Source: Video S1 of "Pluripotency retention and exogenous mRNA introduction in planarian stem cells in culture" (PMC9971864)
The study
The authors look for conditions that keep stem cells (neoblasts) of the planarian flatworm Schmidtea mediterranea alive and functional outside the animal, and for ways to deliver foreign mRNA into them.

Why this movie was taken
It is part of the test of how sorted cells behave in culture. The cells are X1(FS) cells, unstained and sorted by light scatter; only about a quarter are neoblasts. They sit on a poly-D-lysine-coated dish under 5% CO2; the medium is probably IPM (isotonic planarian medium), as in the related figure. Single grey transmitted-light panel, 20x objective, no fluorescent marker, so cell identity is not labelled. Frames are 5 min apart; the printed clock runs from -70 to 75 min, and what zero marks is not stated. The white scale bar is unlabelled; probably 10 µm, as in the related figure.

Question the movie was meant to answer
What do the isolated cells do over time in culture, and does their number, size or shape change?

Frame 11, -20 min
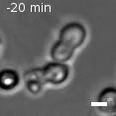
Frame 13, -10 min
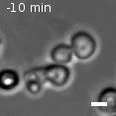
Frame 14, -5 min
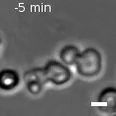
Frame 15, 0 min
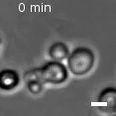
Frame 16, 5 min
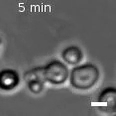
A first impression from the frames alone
Cleavage is unequal from the first visible furrow, and the size difference lasts to the end. At -20 min the furrow already lies off the middle of the elongated cell. The lobes round up to about 16 and 12 µm, and the daughters stay near 16-17 and 11 µm (if the bar is 10 µm) until 75 min. That is roughly a three- to fourfold volume difference if both are spheres. Early placement and persistence argue against a passing bulge. Planarian neoblast asymmetry is usually judged by fate markers, so a physical size asymmetry in an isolated cell would be a separate, measurable feature. A near-lobe grey patch at -20 min suggests the smaller daughter received internal material, although it later looks bright and centreless. The cause could be an off-centre spindle, uneven cortical tension or stress from sorting; one event cannot tell.

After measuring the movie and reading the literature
Flatworm stem-type cell splits into unequal daughters
One isolated planarian cell divides into a large and a small daughter, about 4:1 in volume, that stay unequal for over an hour; the authors made and titled this video to show just that, and whether the first furrow was already off-centre cannot be confirmed.

What cannot be upheld comes first. The first reader's title says cleavage is unequal from the first furrow. In the single frame that shows it (-20 min), the neck sits at 51% of the cell's length, at most 56% if the blurred end is trimmed. The lobes already differ, mainly in width, with a volume ratio of only 1.5-1.6 (arithmetic on). The profile is imprecise: in the S2 control it failed at the neck. No spindle, membrane or DNA label exists here, so the cause of inequality, nuclear inheritance and fate are untested.

What is seen, in 1 of 1 division in this movie, is a lasting inequality. A cell about 17 um across elongates at -25 min, pinches and becomes two cells that stay together to 75 min. Circles fitted to contact-free rim give 15.5 and 9.6 um and a volume ratio near 4; the outer edge gives 3.8, and all 11 frames exceed 2.1. A watershed outline gives 3.0-5.1 where it does not leak, 1.7-1.9 in six frames where it visibly does. The equal division in S2 reads 1.03-1.15 and 0.93-1.32 by the same tools, apart from one misfit. Daughters sum to about 97% of the mother by circles but 88-94% late by watershed; in S2 they sum to only 75-90%. Conservation is therefore approximate, but an equal sister hidden by projection would need about half as much volume again.

Among three independent divisions in the paper's videos, two are unequal: this one and the SiR-DNA cell shown three ways in S3-S5, which has DNA in both sisters and was judged only by eye. All were selected by the authors.

The source paper already reports this. Video S1 is titled an asymmetric division, the same cell fills the ASCD column of Fig. 1G, and pair size was a stated criterion with smedwi-1. Size was therefore not overlooked. Ratio, furrow position and time course are not given.

One residue remains: the ratio appears to grow from 1.5 to about 4 during pinching, as in the C. elegans Q.p neuroblast (1.2 to 2.7). Against it, readings at -15 and -10 min range from 1.3 to 3.3 between methods, and the small lobe touches debris. I give it 0.2. Fast z-stacks with membrane and DNA dyes on many debris-free cells would decide.

Verdict: a real but intended and labelled result, low in novelty.

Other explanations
1) Projection or focus hides an equal sister: against, equal sisters would need about 1.5 times the mother's volume, and the difference persists as the pair moves. For, no z-stack. About 0.03.
2) Bleb, anucleate fragment or dying piece: against, clean neck, separation and a smooth round daughter to 75 min; the independent unequal division has DNA in both sisters. For, no DNA label here and no clear centre in the small cell. About 0.05.
Causes of the inequality (none testable here; they may overlap):
3) Mechanical effect of adhering debris, or sorting/culture stress. For: the small lobe is the one against the debris. Against: the S3-S5 cell and the fixed pair in Fig. 1F are also unequal. About 0.25.
4) Off-centre spindle and furrow. Against: neck at 51-56% of length at -20 min. For: no spindle label, 5-min sampling, roughly 10% error. About 0.35.
5) Gap enlarged during pinching by unequal cortical tension. For: ratio 1.5-1.6 rising to about 4. Against: readings at -15/-10 min scatter from 1.3 to 3.3 between methods, debris contact, one cell. About 0.35.

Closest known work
Nearest: PMC9971864 (source, opened): the same cell, already called an asymmetric division with size as a criterion. Left as new: only numbers (ratio, neck position, time course) for one cell. PMC12286600 (opened by keyword): neoblast pairs in colonies classed by high/low smedwi-1, half of them symmetric renewal; fate, not size. PMC8533874 (opened by keyword): review, about 50% of neoblast divisions asymmetric by piwi-1 level. PMC7979843 and PMC8185449 (opened): no match for the search words. PMC8885824 (opened by keyword): C. elegans Q.p size ratio grows from 1.2 at anaphase to 2.7 at the end of cytokinesis by polarised cortical actin; similar course, different animal, mechanism shown. PMC9928585 (abstract only): fly sensory precursor, branched actin sets daughter size. The source's refs 12 and 25 on pair size/smedwi-1 were not opened.

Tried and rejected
Dark-ring trace: fine for mother and large daughter, jumps to neighbours for the small one in several frames. Ellipse fit: misplaced in many overlays. A longer ellipse script returned nothing. SiR-DNA totals: small sister merges with a neighbour, so no sister ratio. Volume conservation as proof: downgraded, because the S2 control also fails to conserve (75-90%). Internal texture as evidence of nuclear inheritance: rejected. Repeated frames: none seen.

